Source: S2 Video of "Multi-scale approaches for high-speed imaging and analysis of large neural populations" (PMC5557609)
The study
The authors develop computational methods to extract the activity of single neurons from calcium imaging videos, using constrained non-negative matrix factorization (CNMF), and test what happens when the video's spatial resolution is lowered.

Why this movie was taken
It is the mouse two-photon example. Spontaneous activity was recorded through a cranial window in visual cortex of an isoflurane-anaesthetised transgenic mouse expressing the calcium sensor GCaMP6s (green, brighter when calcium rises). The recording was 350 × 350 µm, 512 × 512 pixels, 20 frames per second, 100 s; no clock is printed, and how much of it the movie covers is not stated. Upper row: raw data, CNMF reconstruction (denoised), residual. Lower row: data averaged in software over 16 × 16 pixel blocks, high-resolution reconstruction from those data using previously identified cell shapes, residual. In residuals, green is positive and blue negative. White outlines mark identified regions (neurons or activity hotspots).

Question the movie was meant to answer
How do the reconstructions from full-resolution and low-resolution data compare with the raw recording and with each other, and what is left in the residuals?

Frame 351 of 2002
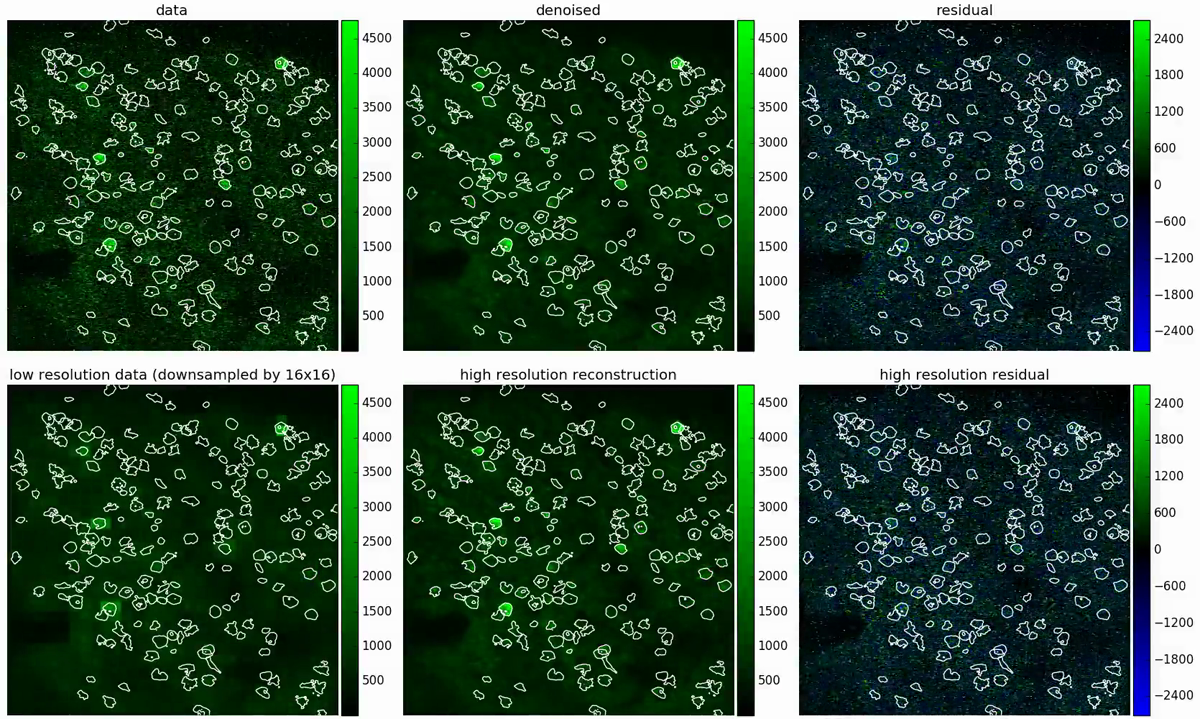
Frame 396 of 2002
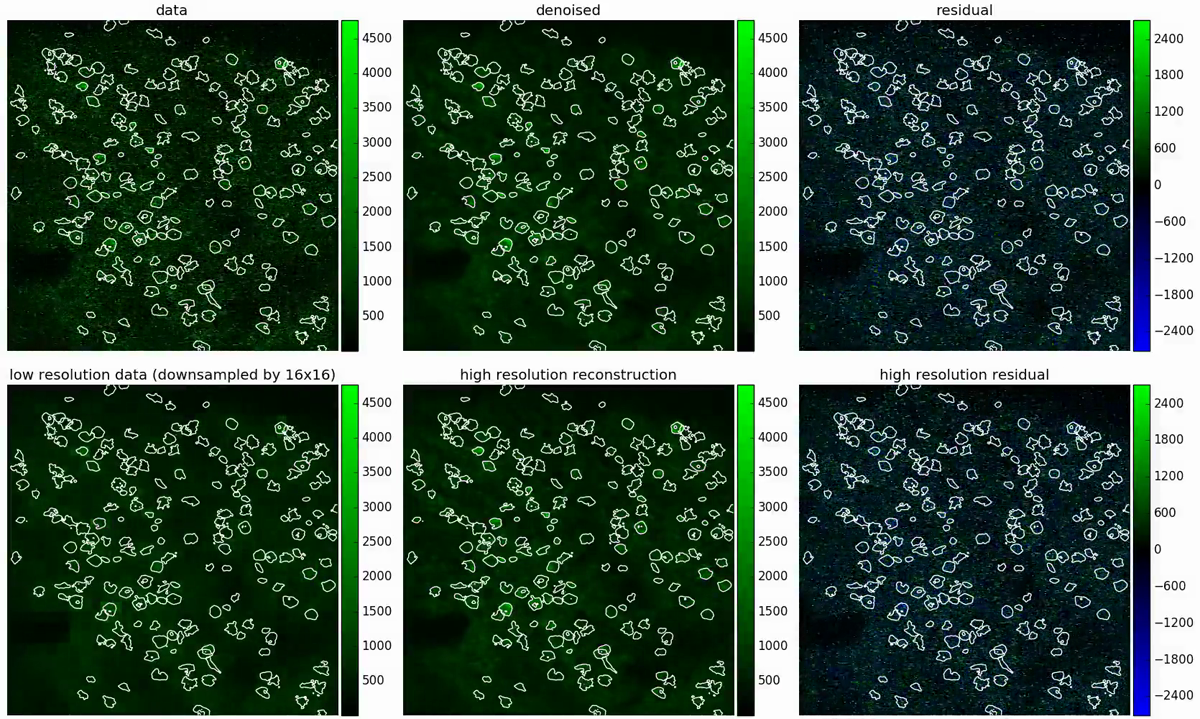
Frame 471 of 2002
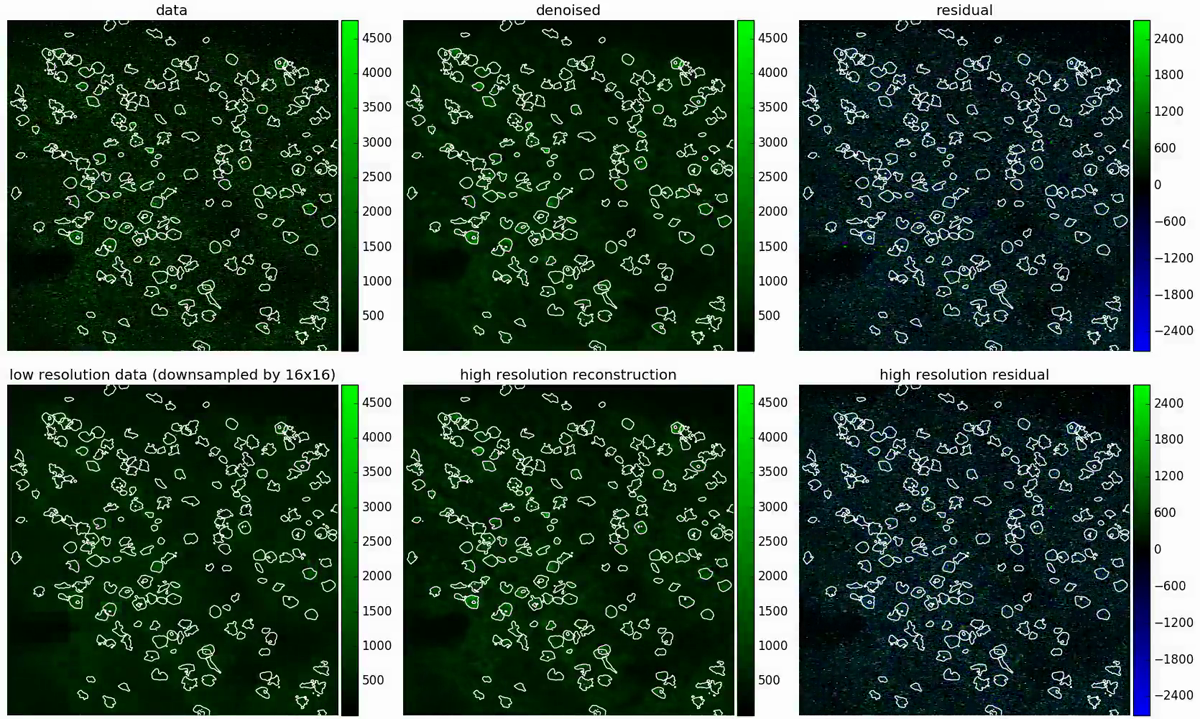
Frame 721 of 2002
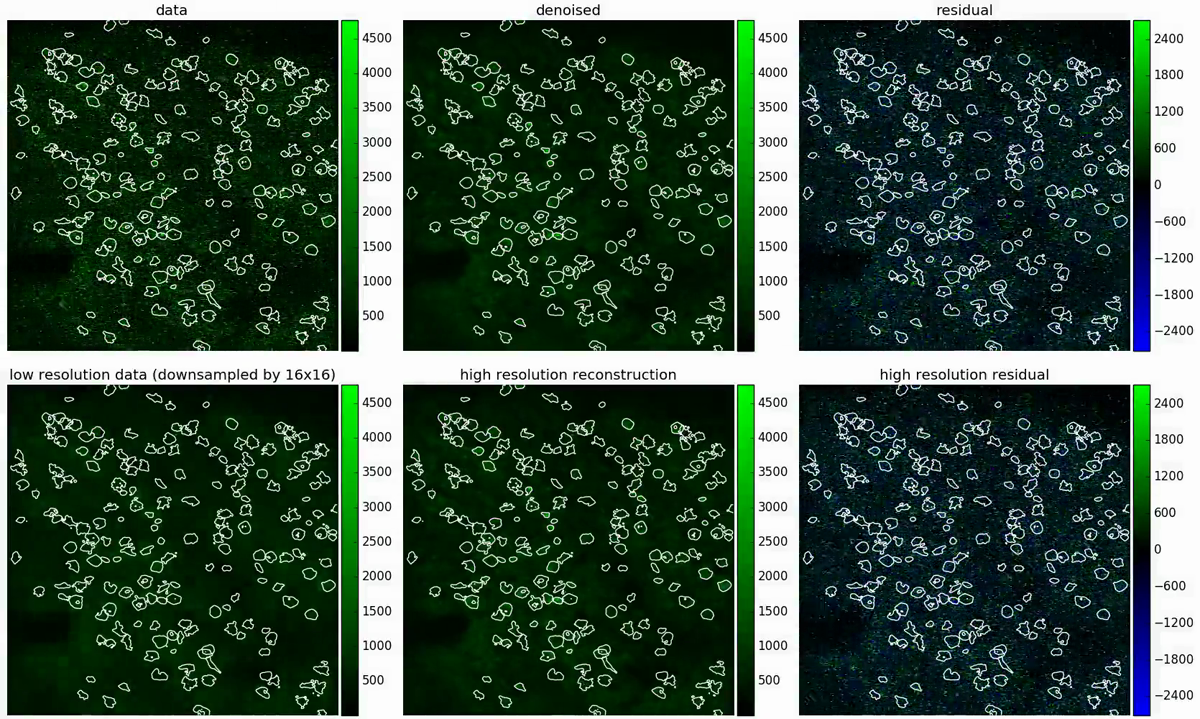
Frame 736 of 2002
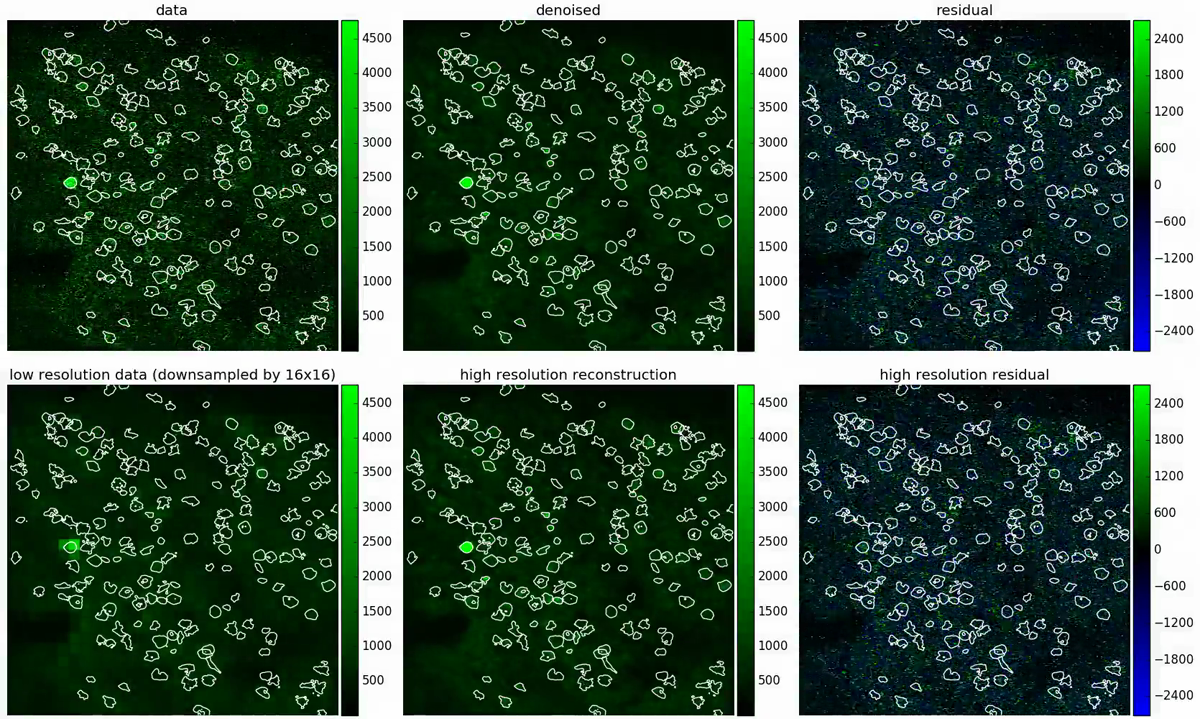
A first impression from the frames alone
A late group of the second burst seems to reappear at the start of the fourth burst. Seen: the outlines active around frames 343 to 351 (edge-group cell, mid-field cell and, more weakly, the repeating cell) match by position outlines active at frames 1666 to 1671, about 66 s later. They were late recruits in the second burst but are among the first cells of the fourth. The order differs: the edge and mid-field cells rise together near frame 333, whereas in the fourth burst the repeating cell is active first, the edge cell is strong by frame 1666 and the mid-field cell strengthens around then. The notes mention only a single returning first-burst cell. Inference: this could be a loosely connected ensemble or cells sharing one input, recalled without a fixed order. Two of the cells are also active at other times, so chance overlap among excitable cells is a serious alternative.

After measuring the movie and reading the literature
Same scattered neurons fire together twice, 66 seconds apart
In one 100-second recording of an anaesthetised mouse's visual cortex, three widely spaced neurons fired within about two seconds of each other twice, about 66 seconds apart, but with only one repeat in one animal it is only weakly established that this is more than chance overlap between bursts of activity.

First, what cannot be tested: this is one animal, 100 seconds and one repeat, so neither coupling nor shared input can be examined, and the evidence that the repeat exceeds chance is weak.

Cells in this mouse visual cortex under isoflurane fire sparsely but cluster in bursts. The first reader thought three cells that joined late in the second burst returned near the start of the fourth. They do: 3 of 3 are active in both episodes and none in bursts 1 or 3. The edge (ROI 13), mid-field (87) and repeating (107) cells have raw-panel onsets at frames 341, 333, 345 and again at 1665, 1669, 1641. The same somata light up: difference patches correlate at 0.87-0.90 and surrounding annuli barely change. They lie 135-215 µm apart. Nearby outlines show no common shift. Cell 87 has no other event, while 13 has two and 107 four elsewhere.

Cell 107 leads at 1641 but rises again at 1665 with the others, so the reported change of order is partly an extra event. The trio is also not alone: at threshold 15, 16 and 21 cells join the two episodes and 7 join both, leaving 9 and 14 unshared. Order is unresolved (rho 0.52, p 0.23).

Is it more than chance? The reader's proposed test is passed (0.44% of circular shifts, 0.32% of burst-preserving shuffles), but the trio was picked because it repeated. Searching all pairs of windows under the burst-preserving shuffle gives p 0.006-0.11 for 48- and 64-frame windows and 0.09-0.26 for 32 frames. Leaving out the trio, or 87 alone, or the other shared cells removes significance from this global test (p 0.07-0.98). With the windows fixed by the trio, the remaining cells still share slightly more than expected: 4, 3 and 2 against 1.6, 0.7 and 0.4 (p 0.053, 0.025, 0.044). So the result is suggestive and rests on few cells.

I give partial reactivation about 50% and chance overlap of excitable cells about 45% (my judgement).

The source paper uses these data to test decimation, and the parts I examined do not report or plot co-activity. The kind of event is known: isoflurane bursts contain recurrently recalled neurons (PMC13333928), and spontaneous ensembles in awake visual cortex exceed shuffled levels (PMC8376248). The other movie is zebrafish, so there is no replicate. A longer recording counting returns of these cells would decide it.

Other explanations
(1) Chance overlap of excitable cells in general bursts, about 0.45. For: one repeat; 107 has six events and 13 four; several global p values are 0.05-0.26 and the result rests on few cells. Against: 87 has 2 of 2 events in these episodes, and event counts and burst times are already kept in the null.
(2) Crosstalk from demixing, codec or neuropil, under 0.03. For: stale compression plateaus reset every 250 frames and field background rises about 5 grey levels in bursts. Against: seen in raw pixels inside the outlines, annuli +1 to +11, cells 135-215 µm apart.
(3) Different neighbouring cells, about 0.01: patch correlations 0.87-0.90.
(4) Focus or tissue movement, about 0.01. Of the outlines within 45 µm (6, 16 and 10 around the three cells) most change by under 10 grey levels in both episodes. Exceptions: 28 (+25), 29 (+17), 92 (+22), 109 (+12) and 111 (+62) in the later episode, and 86 (+24), 102 (+18), 68 (+12), 106 (+11) in the earlier; several outlines fall, e.g. 91 (-33), 66 (-28), 124 (-29), as earlier events decay. None rises by more than 10 in both episodes except 92 (+8, +22, borderline, touching no trio outline). Not a common shift.

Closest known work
Nearest: PMC13333928 (passages opened): mouse cortex under isoflurane burst-suppression; 38 successive bursts mix newly recruited and 'recurrently recalled' neurons, recall falling with interval. Same: partial recall of cells across bursts under the same anaesthetic. Differs: cortex-wide, thousands of cells, ECoG; here one 350 µm field and two episodes. Left as new: only this instance, in which the three cells are absent from the intervening burst 3.
PMC8376248 (passages opened): spontaneous ensembles in layer 2/3 of awake mouse visual cortex exceed shuffled data and last weeks. Same area and GCaMP6; differs in state and length.
PMC4338011 (passages opened): isoflurane raises spontaneous pairwise correlations in mouse V1; no named group recalled in what I read.
PMC4830828 and PMC3689151 (abstracts from search only): isoflurane synchrony in barrel cortex; repeating sequences in hippocampal slices.

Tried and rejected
Neighbour swap, neuropil, focus and codec explanations. Denoised traces as sole evidence, because stale compression plateaus distort decays; decisive tests were redone on the raw panel. Circular shifts as the main test: they destroy bursts. Late B2-B4 overlap of 7 vs 2.2 (hypergeometric p 0.002) not relied on, as its windows were chosen after looking; the wider B2-B4 overlap is 8 vs 4.8, p 0.063. Fixed firing order: rho 0.52, p 0.23 over seven cells; 0.6, p 0.28 over five. Cell 146 as a member: strong first, weak second, and no raw-panel onset in the later window. A second repeating set (45, 91, 104, 140 near 997-1021 and 1373-1393) starts in a different order and never won the full global test. At threshold 10 with 32 frames the best pair was a different one (windows at 17 and 1649).

